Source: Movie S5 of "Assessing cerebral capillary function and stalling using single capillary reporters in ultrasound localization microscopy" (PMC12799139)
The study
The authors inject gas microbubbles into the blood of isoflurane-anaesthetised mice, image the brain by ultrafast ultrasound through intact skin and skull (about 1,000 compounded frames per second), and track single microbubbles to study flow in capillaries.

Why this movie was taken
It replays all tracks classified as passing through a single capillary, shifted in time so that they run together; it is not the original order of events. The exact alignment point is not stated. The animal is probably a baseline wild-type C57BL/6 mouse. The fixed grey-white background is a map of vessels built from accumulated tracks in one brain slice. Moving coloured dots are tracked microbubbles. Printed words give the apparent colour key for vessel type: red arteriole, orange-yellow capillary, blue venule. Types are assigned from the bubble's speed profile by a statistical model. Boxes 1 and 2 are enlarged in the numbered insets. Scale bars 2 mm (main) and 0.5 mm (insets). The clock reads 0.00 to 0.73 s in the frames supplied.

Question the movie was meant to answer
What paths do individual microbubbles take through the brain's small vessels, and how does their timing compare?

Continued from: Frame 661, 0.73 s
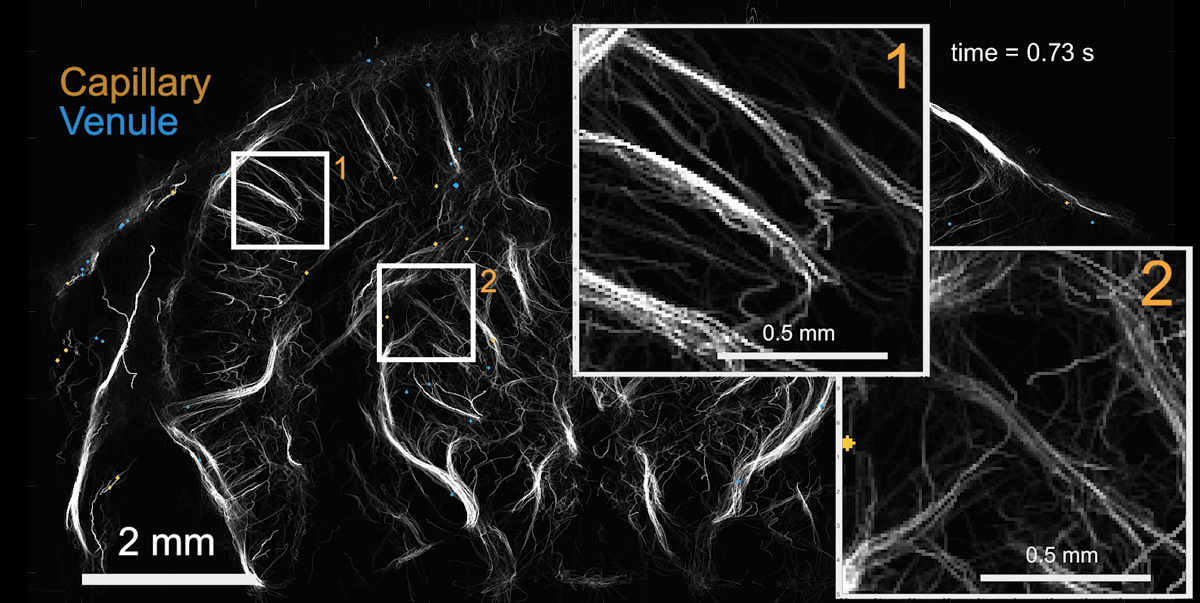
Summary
Arterioles supply the mouse brain, capillaries slow blood for exchange, and venules collect it. Microbubbles show this sequence because they travel inside vessels with the blood. From 0.01 to 0.05 s all visible bubbles were arteriolar and separated onto different branches. Most moved at a few mm/s and the fastest sustained runs reached about 30 mm/s; in the two boxes the typical speed fell from about 7 to 4 mm/s as entry neared. By 0.06 s all had become capillary together, so the replay is almost certainly aligned at capillary entry. Through 0.19 s most moved at about 0.3–4 mm/s in mixed directions, and some hesitated and then went on. This ranking agrees with optical measurements in mouse cortex, averaging 5.6 mm/s in arterioles and 1.0 mm/s in capillaries (PMC10362155). Venular bubbles appeared abruptly at 0.19 s, about 0.13 s after entry, and conversion was then staggered. From 0.25 s many sped up, most clearly along cortical paths running outward to the surface, as expected where tributaries merge into ascending venules. Deeper venular flow was less uniform: in box 2 it ran both ways along one bundle. Most tracks had ended by 0.43 s. A slow remainder kept converting singly, and about 2% were still capillary at 0.73 s, about 0.67 s after entry.

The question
Partly answered. Individual bubbles pass from arteriolar branches through short, variously directed capillary paths into venules (0.04, 0.15 and 0.30 s). Capillary entry is simultaneous only because of alignment; exit is not. Capillary time ranges from about 0.13 s (first conversions at 0.19 s) to at least 0.67 s (0.73 s), at least a fivefold spread. The shortest time is probably a tracking or model minimum, because conversions start abruptly across the brain, and track selection may cut off the longest. Speed helps assign vessel type, so slowing in capillaries is partly built in. The single slice hides through-plane travel, and the shifted times cannot show which bubbles shared a vessel simultaneously.

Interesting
1. Some capillary bubbles hold nearly still, then leave (0.15, 0.25 and 0.43 s). Three at box 2's lateral edge stayed within about 0.08 mm from 0.30 to 0.52 s, and all three later moved off. This could mark a slow, stall-prone site, but none was lastingly stalled. Confidence is low, because through-slice travel looks similar and the three could be repeated tracks of one bubble. Original timestamps, volumetric ultrasound and two-photon imaging of red cells and leukocytes could test it.

2. Two successive runs left beside box 1's middle vessel with nearly the same path and acceleration (0.52 and 0.61 s, about 11 to 16 mm/s). Venous merging probably sets this profile. Confidence is moderate; many more tracks, matched to mapped junctions and cardiac phase, would test it.

3. Some venule-class bubbles in box 2 do not look like simple convergence: opposite flows share the larger bundle (0.33–0.43 s), and one runs from a thick trunk along finer branches while slowing (about 0.45–0.48 s). They may be veins overlapping in depth, or arteriolar bubbles misclassified because speed assigns the class. Confidence is low; volumetric tracking with flow direction would decide.

4. Many late bubbles at 0.73 s (about 16 of 39) lie along the outer lateral margin. These might be slow superficial cortical routes, or scalp or muscle vessels, since imaging was through skin. Confidence is low. Registration to skull anatomy, then comparing transit times inside and outside the brain, would decide.

